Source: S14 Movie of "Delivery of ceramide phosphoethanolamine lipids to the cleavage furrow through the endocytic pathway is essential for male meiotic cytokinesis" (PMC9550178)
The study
The authors study the sphingolipid ceramide phosphoethanolamine (CPE) in Drosophila testis. They film live spermatocytes, released from dissected testes into culture medium, in meiotic division, and test what CPE and the membrane-traffic proteins Rab7, Rab11 and Rab35 do there.

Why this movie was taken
It is one of a set comparing wild-type and Rab-impaired spermatocytes. These cells express dominant-negative Rab11 (EYFP-Rab11 S25N), switched on by moving third-instar larvae from 22 to 30°C; testes were dissected four days later. Cells were treated before imaging with PlyA2-mCherry, a protein that binds CPE and is used to see it at the plasma membrane and inside cells. One panel, one colour (orange), presumably PlyA2-mCherry; the caption does not give the colour, and no separate EYFP channel is evident. Spinning disk confocal; whether the view is one plane or a projection is not stated. 51 frames, about 2 min apart; printed clock from 0 to about 1 h 40 min. Scale bar 4 µm.

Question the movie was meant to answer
When Rab11 function is impaired, where is the CPE probe signal over time, and how does cell shape change during division?

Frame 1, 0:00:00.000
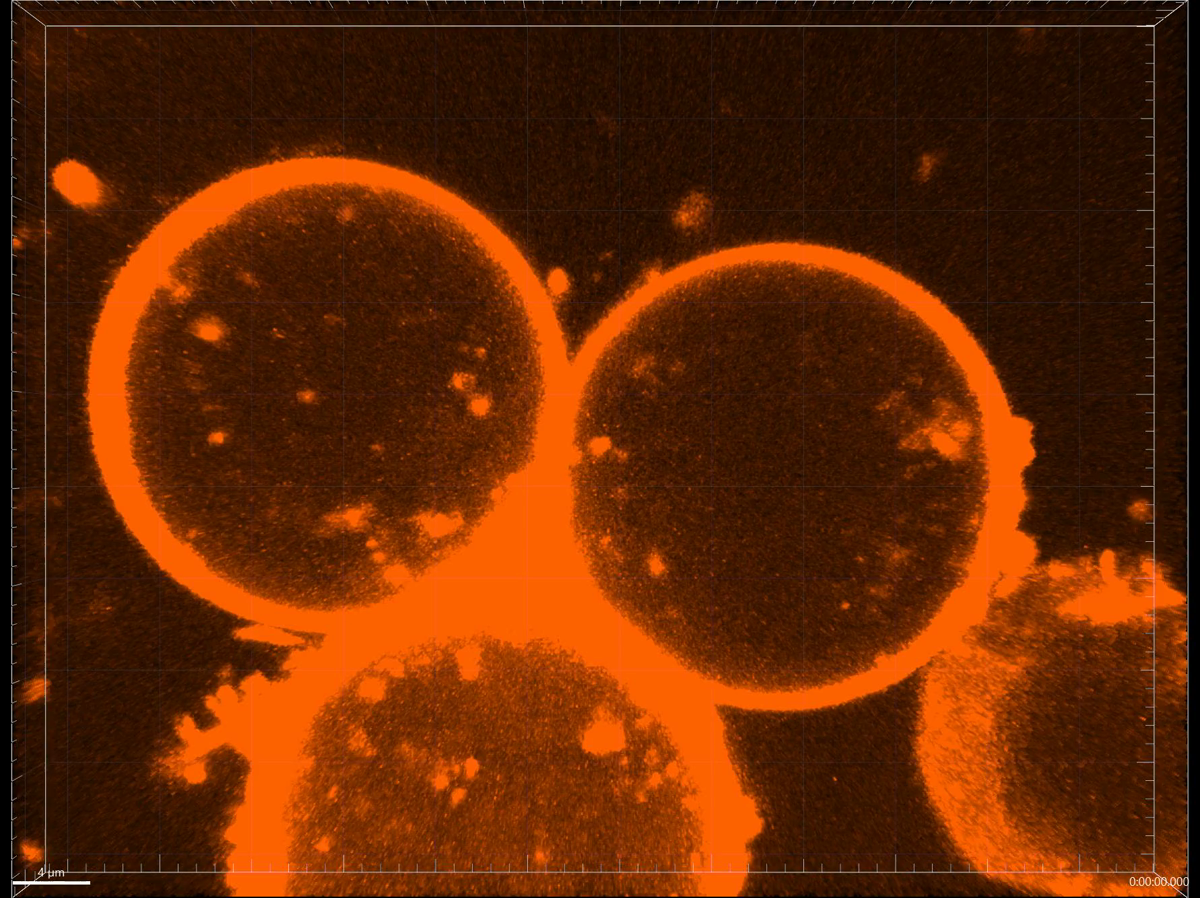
These are Drosophila spermatocytes, large germ cells that divide by meiosis. In a normal division, the spindle elongates, an actomyosin ring pinches the equator, and the cell must add membrane to cover the greater surface of two daughters. Rab11 directs vesicles from recycling endosomes to the surface; in other work on these cells, it is needed for furrow ingression. The S25N form is held in the inactive, GDP-like state and should impair this delivery. CPE, an abundant sphingolipid in flies, is read out by PlyA2-mCherry, so the movie asks whether CPE-rich membrane still reaches the division site and whether the cell can furrow.

At the start, the two fully visible cells are round, about 24 µm across, with no elongation or furrow; this fits primary spermatocytes before cytokinesis, though without a spindle or DNA marker their exact stage is unknown. The probe outlines each whole plasma membrane, with no equatorial enrichment, although the saturated rim would hide modest differences. Scattered internal puncta and clusters, mostly toward the cell periphery, are probably endosomes carrying internalised probe. The lower cell has a brighter interior and a knobbly surface, perhaps from greater uptake, or from blebbing and a leaky membrane in a stressed cell.

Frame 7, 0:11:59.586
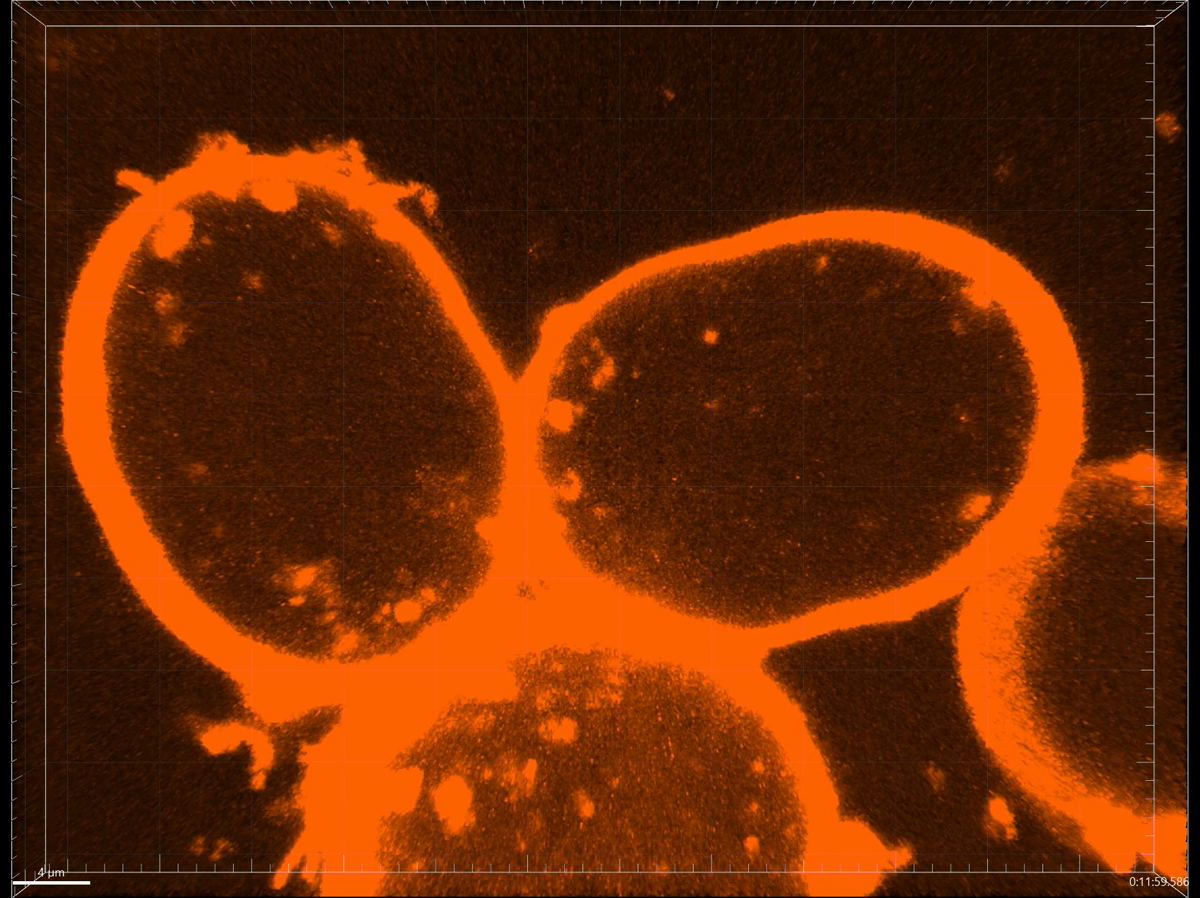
Both upper spermatocytes have entered anaphase-like elongation, almost in step, as expected if they come from the same cyst. They stay nearly round for about the first 4 min, then stretch steadily; the right cell goes from about 23 to 29 µm long while narrowing. Spindle elongation and equatorial cortical contraction probably drive this, so impaired Rab11 has not prevented it. The right cell's opposing flanks now flatten and dip slightly, probably the start of a furrow; the left cell's sides are only flattened.

PlyA2-mCherry shows no equatorial enrichment: the rim looks thinner along the right cell's flanks than at its far pole, though saturation limits that comparison. Internal puncta lie mainly toward the two ends, perhaps endosomes held near the spindle poles, but much of this bias predates elongation. Irregular protrusions appear at the left cell's free pole as it stretches, possibly polar blebs releasing cortical pressure, or adhering probe-rich membrane. The lower cell does not visibly elongate.

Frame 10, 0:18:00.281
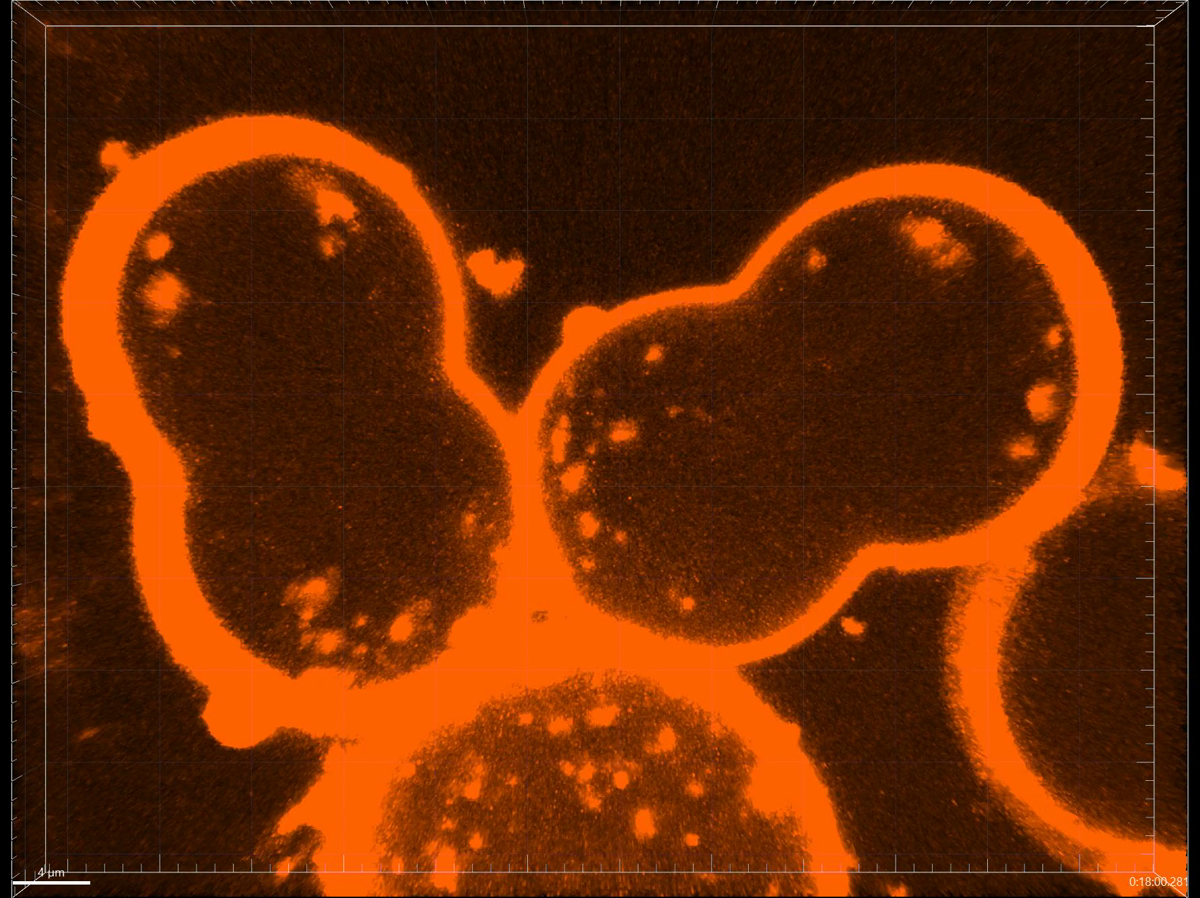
Both upper spermatocytes are now cleaving. The right cell's notch forms first, by roughly two minutes, but the left cell has drawn level: inside the bright rim, each waist narrows from about 19 µm at 12 min to about 14 µm now. The right cell's furrow only looks deeper because its lobes are slightly wider. As the waists narrow, the poles round into two lobes, as expected if an actomyosin ring squeezes cytoplasm outward. Impaired Rab11 has therefore not blocked early ingression; contractility and existing surface membrane may suffice so far, or inhibition may be incomplete.

PlyA2-mCherry still shows no furrow enrichment: the right cell's rim is thinner at the furrow than at its far pole. Internal puncta, probably endosomes, form clearer polar groups while the equatorial cytoplasm is nearly empty, so CPE-rich vesicles are not visibly gathering there.

The left cell's polar protrusions peeled off as a strand, leaving a smooth pole, which favours adhering membrane over the blebs suggested earlier. The lower cell remains undivided.

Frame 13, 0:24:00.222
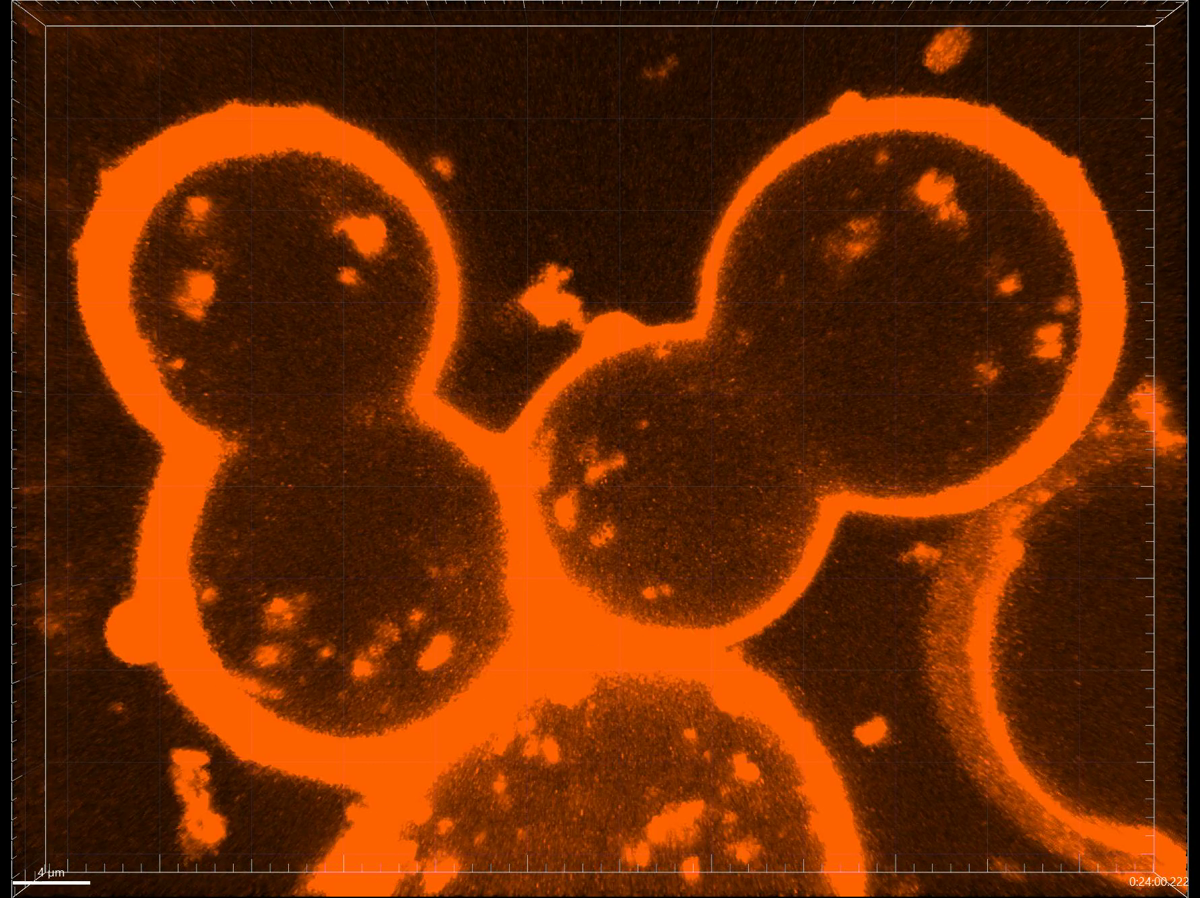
Both upper spermatocytes keep constricting, so their actomyosin rings probably still pull effectively despite impaired Rab11. Measured inside the bright rim, each cytoplasmic bridge narrows from about 14 µm to 9–10 µm, with the clearest step between 20 and 22 min, and the left cell is now slightly ahead. The shallow dips become sharp notches between rounded lobes, but both bridges remain wide open, so any Rab11-dependent step could still fail later.

The right cell's lobes, equal at 18 min, become unequal: inside the rim, the free lobe swells to about 19 µm, while the lobe pressed against neighbours shrinks to about 15 µm. Pressure may be driving cytoplasm through the open bridge, although a tilted cell or focal shift could exaggerate this.

PlyA2-mCherry still shows no convincing furrow enrichment. A faint haze across the left cell's bridge may be out-of-focus furrow membrane. The internal puncta, probably endosomes, move within the lobes but do not gather at the equator. The lower cell remains undivided.

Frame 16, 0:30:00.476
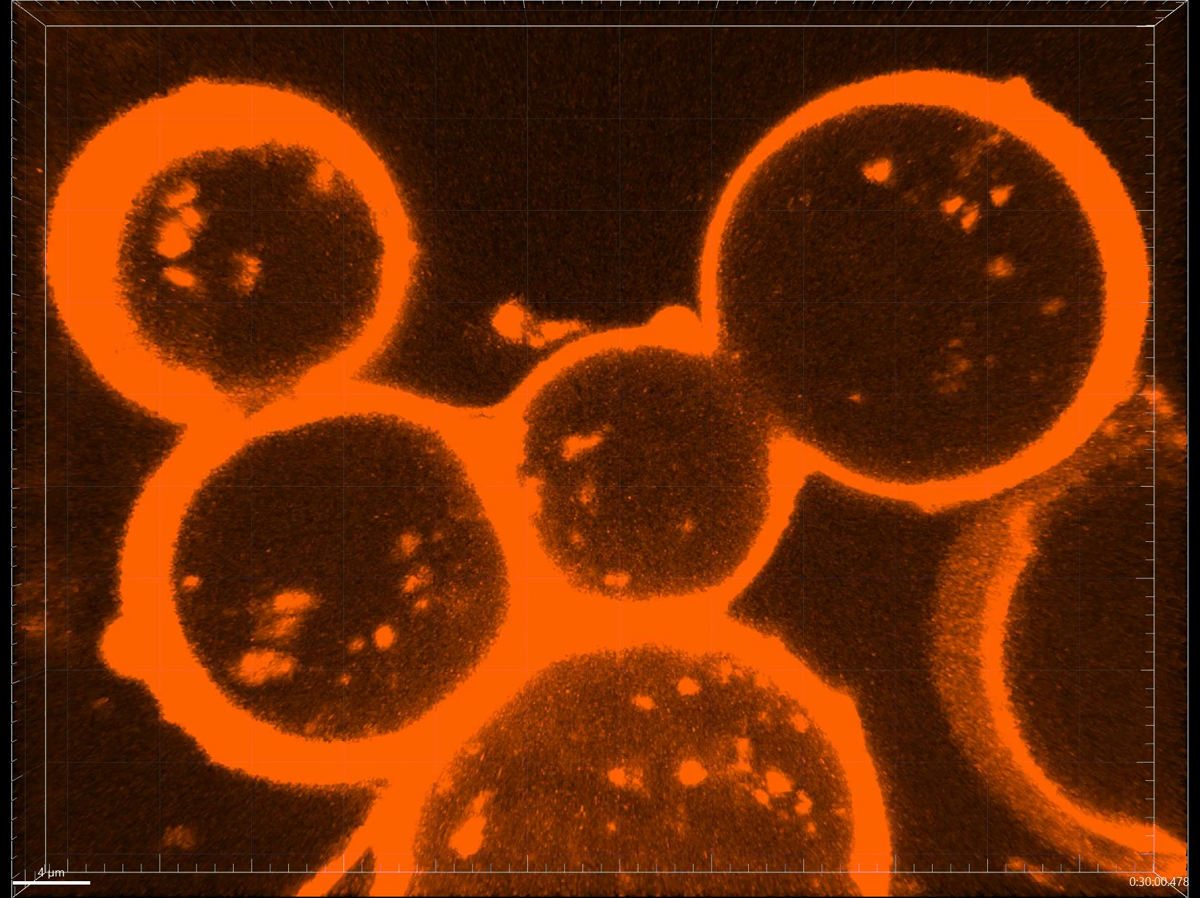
The two dividing spermatocytes now diverge. In the left cell, the furrow closes from about 9–10 µm to under 7 µm by 26 min, and by 28 min PlyA2-mCherry spans most of the remaining gap; by 30 min no opening is visible. Ingression can therefore go deep despite impaired Rab11, but this is not proof of completed cytokinesis. The upper daughter's blurred, thickened inner edge suggests that it has tilted or left focus, which could hide a bridge. Male germ cells normally keep ring canals between daughters anyway.

The furrow signal starts as small patches at the notch tips, then joins across. It probably marks converging furrow membrane, although locally delivered CPE vesicles could contribute. The large internal puncta stay away, even from this deep furrow. In wild type, Rab11 puncta also begin at the poles but reach the furrow by mid-telophase (PMC4631508), and probe-marked puncta crowd into deep furrows, so delivery may be failing here.

The right cell's bridge narrows to roughly 5 µm but remains open. Its free lobe widens to about 20 µm inside the rim while the confined lobe shrinks from about 15 to 13 µm, strengthening the case for pressure-driven cytoplasmic flow through the bridge. The lower cell remains undivided.

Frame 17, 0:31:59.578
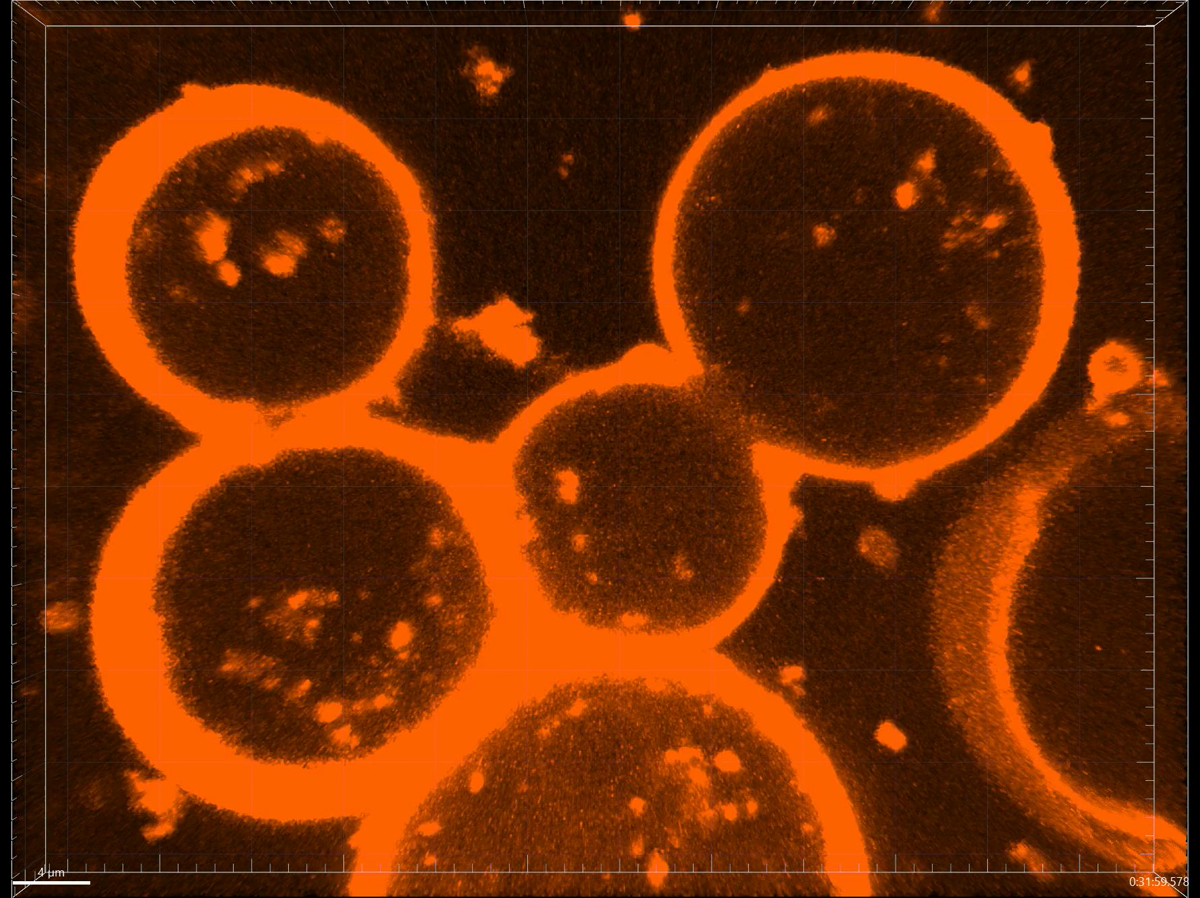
The right cell's furrow has slowed sharply: its bridge is still about 4.5 to 5 µm wide, hardly narrower than two minutes ago, and both lobes keep their widths, about 20 µm (free) and 13 µm (confined). Ring tension, membrane supply and pressure in the lobes may be near balance. One interval cannot separate a pause from the failure expected when Rab11 is impaired. A faint PlyA2-mCherry haze crosses the bridge, probably out-of-focus furrow membrane.

The left cell now looks better separated. Its upper daughter has come back into focus as a round profile about 14.5 µm wide, against roughly 17 µm for its sister, and a continuous probe-rich boundary lies between them. This strengthens the case for deep ingression, although a narrow ring canal could lie within the boundary or outside this plane.

Puncta rearrange inside the lobes without collecting at either division site. Both pairs shift as probe-rich fragments appear in the medium, so the free lobe's pivoting is probably passive. The lower cell remains undivided.

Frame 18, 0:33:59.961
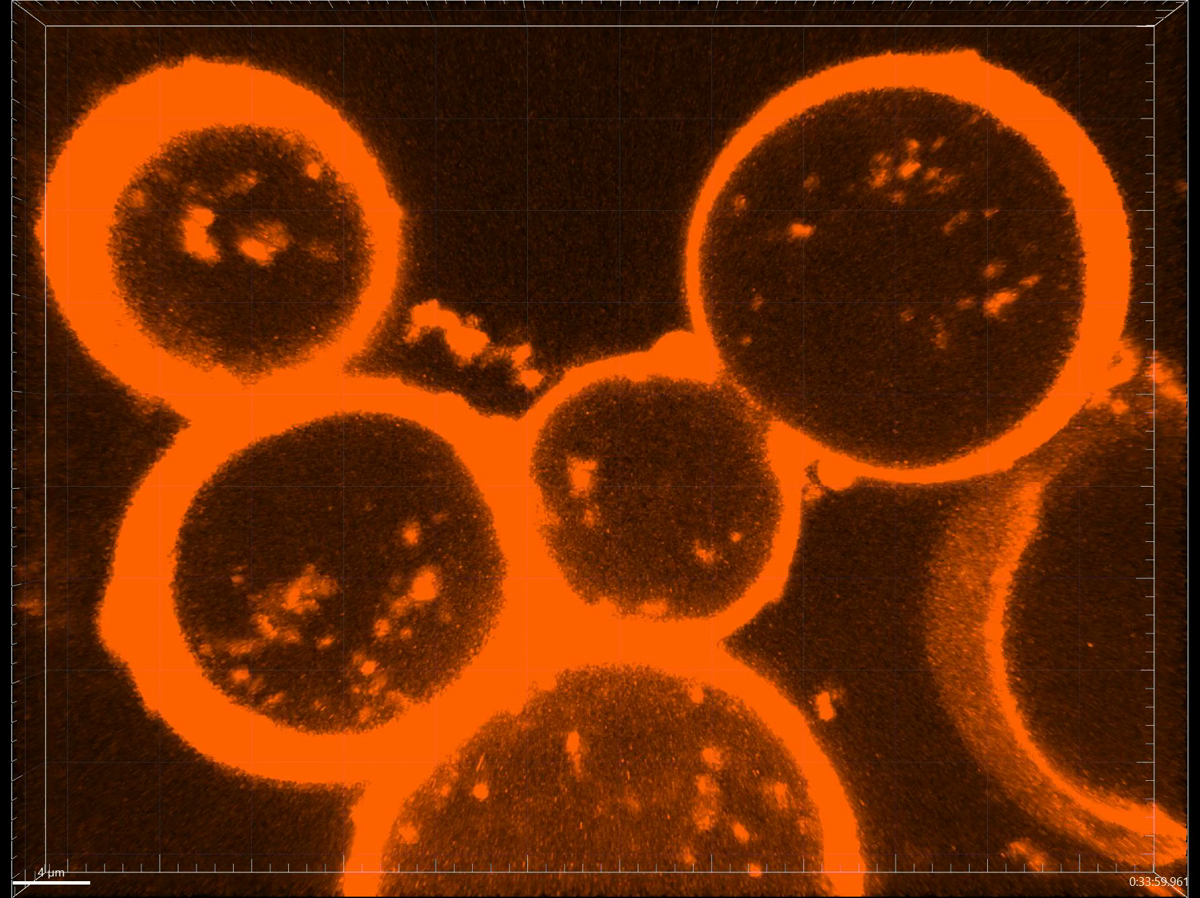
The right cell's furrow is moving again: its bridge narrows from about 4.5 to roughly 3 µm, and PlyA2-mCherry haze now covers more of the gap. The slowdown noted at 32 min was therefore more likely a pause than a final stall, and the ring probably still has tension and membrane to draw on despite impaired Rab11. The haze probably comes from furrow membrane converging above or below focus, so the true opening is uncertain. The lobes remain very unequal, about 20 µm (free) against 12 µm (confined), so a little more cytoplasm may have passed through before the bridge tightens.

In the left cell, the probe-rich boundary between daughters stays continuous, and a small dim gap within it has filled in. Its upper daughter looks smaller inside a thicker, blurred rim, probably because it has tilted or left focus rather than lost volume or gained CPE.

Puncta shift within every lobe, more scattered in the free one, but none gather at either division site. The lower cell remains undivided.

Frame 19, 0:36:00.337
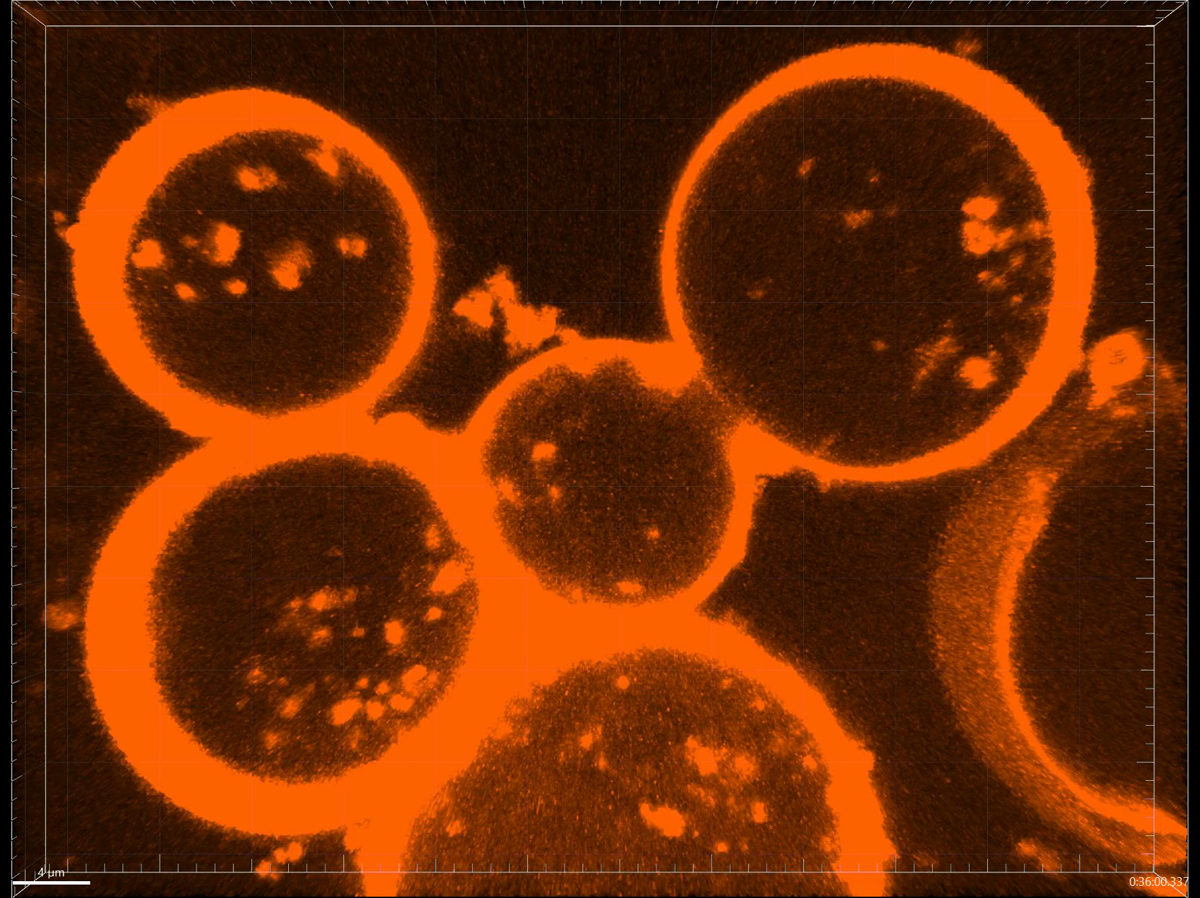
The right cell's furrow gains no clear ground over these two minutes. Its bridge stays roughly 3 to 3.5 µm wide, and the lobes remain unequal at about 20 µm (free) and 13 µm (confined), so the bulk flow into the free lobe seems to have stopped. Ring tension may again be balanced by pressure or limited membrane supply, though one interval cannot show failure. PlyA2-mCherry thickens on one side of the bridge, just inside the confined lobe; this could be folded furrow membrane or newly added CPE-rich membrane, but an adhering outer bleb seen at an angle is also possible.

The left cell's upper daughter returns to about 15 µm inside a thinner, sharper rim, confirming that its apparent shrinkage was tilt or focus. The probe-rich boundary with its sister persists, with no visible opening.

Puncta, probably endosomes, lie mostly toward the free lobe's outer pole, away from its bridge; some of this may be lobe rotation. The lower cell remains undivided.

